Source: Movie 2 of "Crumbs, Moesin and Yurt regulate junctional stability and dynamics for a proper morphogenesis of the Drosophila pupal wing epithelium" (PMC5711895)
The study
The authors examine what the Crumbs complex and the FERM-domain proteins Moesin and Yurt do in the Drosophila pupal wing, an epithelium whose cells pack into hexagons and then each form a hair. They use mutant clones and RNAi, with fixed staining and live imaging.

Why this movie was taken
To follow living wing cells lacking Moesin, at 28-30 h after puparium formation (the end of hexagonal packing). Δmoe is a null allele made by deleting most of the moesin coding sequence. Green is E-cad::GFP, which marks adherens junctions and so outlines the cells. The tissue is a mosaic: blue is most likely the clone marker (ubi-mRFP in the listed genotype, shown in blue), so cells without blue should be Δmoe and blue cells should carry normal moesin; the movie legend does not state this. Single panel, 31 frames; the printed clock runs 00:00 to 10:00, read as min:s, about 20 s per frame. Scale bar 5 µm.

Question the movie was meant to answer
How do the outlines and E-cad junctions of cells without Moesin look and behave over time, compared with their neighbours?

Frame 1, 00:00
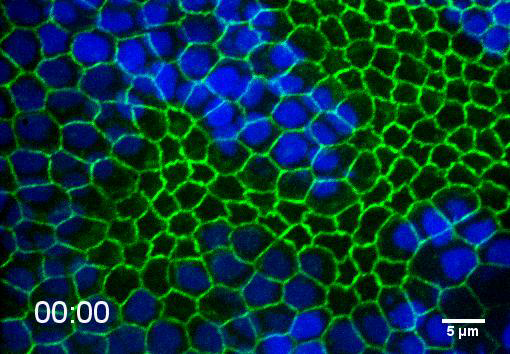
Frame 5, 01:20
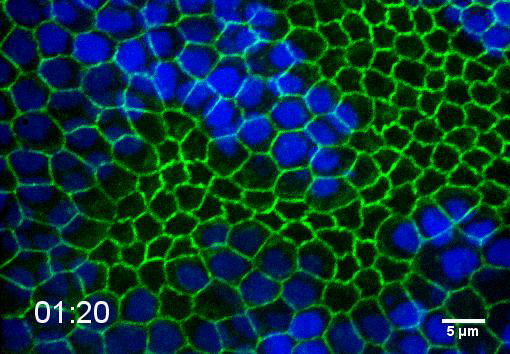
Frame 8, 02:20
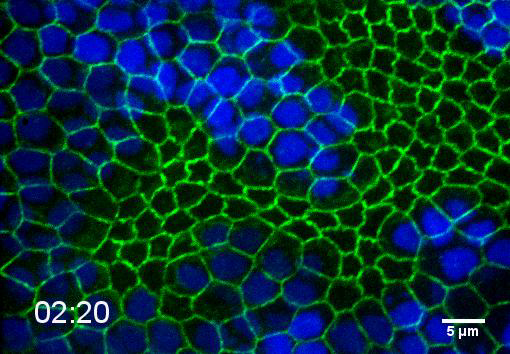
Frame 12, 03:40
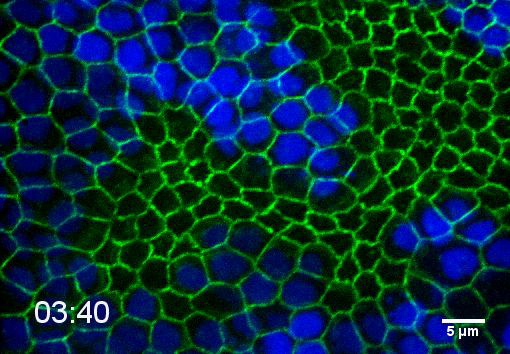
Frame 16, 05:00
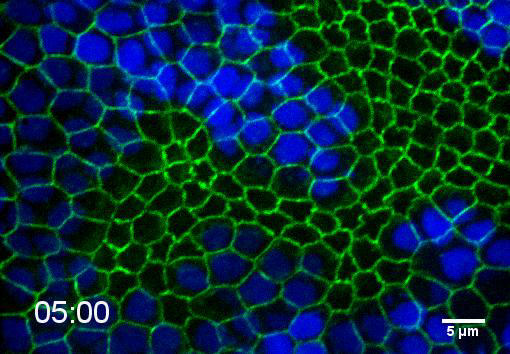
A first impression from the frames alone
Marked apices splay beyond their nuclei toward the mutant territory. In the small bright group the marker-filled bodies sit close together, while the E-cad outlines spread outward past them. At the tip of the upper group, the dome likewise extends beyond the marker toward the clone. The offset points in different directions at different borders, each time toward mutant cells, so a single image shift does not explain it easily. Border cells may lean or fan out apically as mutant apices shrink, with the size mismatch absorbed by tilt (inference). The marker is an unchanging image, so its registration and depth are uncertain.

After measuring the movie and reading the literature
Normal cells may lean toward shrunken mutant neighbours
In one fly-wing mosaic, the tops of 42 of 56 normal cells sit closer to Moesin-lacking tissue than their own marker-filled bodies do at the movie's start, but the marker is a single frozen image and the bias weakens to nothing at the patch edges by the end, so a true lean is untested.

The test that would settle this, a z-stack with bodies and junctions, does not exist for this movie, so tilt and its cause are untested.

Cells without Moesin have small tops: 9.3 um2 in unmarked tissue against 17.0 um2 in marked tissue here, as the authors report. The question is whether normal cells lean into the space.

The marker cannot show movement. Blue is one image repeated in every frame, while the green outlines drift and fade. That the rounded bodies lie below the junctions is inferred.

At the start, 42 of 56 paired cells have their apex displaced toward unmarked territory relative to their body, by 0.53 um on average. A single misregistration cannot do this: the lower-right group asks for a shift up and left, the upper group right, the left side down and right. About 0.3 um survives removal of linear and quadratic fields in the first frames, and 0.23 um in mid-movie. The lower-right group is the clearest, 5 of 5 cells at all three times, about 1.0-1.2 um before any correction.

Several measurements go against a confident reading. By the end the count is 36 of 51 with p=0.045, the field-corrected residual is not significant (p 0.07-0.11), and without the five lower-right cells p is 0.16. Border cells fall from 15 of 19 to 10 of 18, while interior cells keep the bias (26 of 33), so an edge-only effect is not supported. The E-cad brightness gradient, a rough guide to slope, takes over a third of the frame-1 effect but little later. Fanning out of apices is weak: clear in the lower middle (1.06), slight on the left (1.03), not significant in the lower right or upper group.

My best explanation, at about 40%, is a shallow lean of normal tissue toward the constricted patch, extending beyond the edge row. A sloping surface, or a marker image taken at another moment, remain serious rivals.

One practical point: apices straddling the marker edge are of normal size, 16.4 um2 in 16 cells, so this marker may mislabel normal edge cells as mutant in this movie. In Fig. S5d marker and junctions coincide, so the published measurements need not be affected.

The source text on Moesin and its clone figures (Fig. 5, S4, S5) do not report the offset. The principle is known: constricting MDCK patches draw neighbouring apices inward by 1.3 um, and salivary placode cells tilt toward their pit. What could be new is only the instance beside Moesin-null clones.

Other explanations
1. Surface slope or curvature, about 30%. For: vectors are correlated over about 100 px and a linear field explains 17-30% of variance; the lower-right group adjoins a dim area of very large cells; the local E-cad brightness gradient is aligned with the outward direction (mean cosine 0.60-0.65), and including it cuts the outward coefficient from 0.59 to 0.36 um in frame 1. Against: later the coefficient hardly moves (0.54 to 0.47, 0.38 to 0.41), and quadratic removal leaves 0.28 um early. E-cad is also brighter in mutant tissue, so brightness is a poor guide to slope.
2. Marker image taken at another moment, with drift and uneven movement, about 20%. For: frozen blue, moving green, effect fading. Against: groups need opposite shifts.
3. Bodies off-centre or out of plane in large apices, about 10%. For: two large unmarked border apices carry faint blue (17 and 12, mutant 0). Against: apex area does not track faint blue in 28 edge cells (rho 0.14, p=0.49); no direction is predicted.
4. One registration shift: rejected.

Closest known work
Nearest: PMC9474505 (OptoShroom3, opened in passages): induced constriction in MDCK sheets moves neighbours' apical side toward the patch, 1.31 +/- 0.63 um in the adjacent area, less farther out. Same direction and scale; acute and tracked in time. Left as new: a possible steady offset beside Moesin-null clones in the pupal wing.
PMC6089598 (salivary placode, opened in passages): cells farther from the constricting pit tilt progressively toward it, measured at two depths. Same geometry; a normal placode, not a clone.
PMC5711895 (source, opened): same clones and constriction; no offset.
PMC7895924 (mosaic Vangl2, abstract only): mutant cells prevent neighbours' constriction; different effect and tissue.
PMC5282066 (clone interface contractility, abstract only): clones deform in 3D through boundary actomyosin.
PMC9081377: opened, no match for tilt.

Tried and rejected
Single global shift: rejected. Edge-only effect: not supported, since interior cells show the offset as often or more often later (27/37, 27/33, 26/33 against 15/19, 11/18, 10/18 at the border). First pairing included wrong pairs near the dim lower-right region, and gave border 0.60 and interior 0.55 um raw in frame 1 and a non-significant border test at the end (p=0.16); the region was excluded later. Neighbour-edge ratios of 1.07-1.18 are inflated by edge selection; 1.02-1.12 is preferred. Faint blue as a sign of hidden normal cells: no overall relation. E-cad gradient as a slope proxy: takes over a third of the frame-1 effect, little later. Fixed figures: by eye only. A check failed on a syntax error.

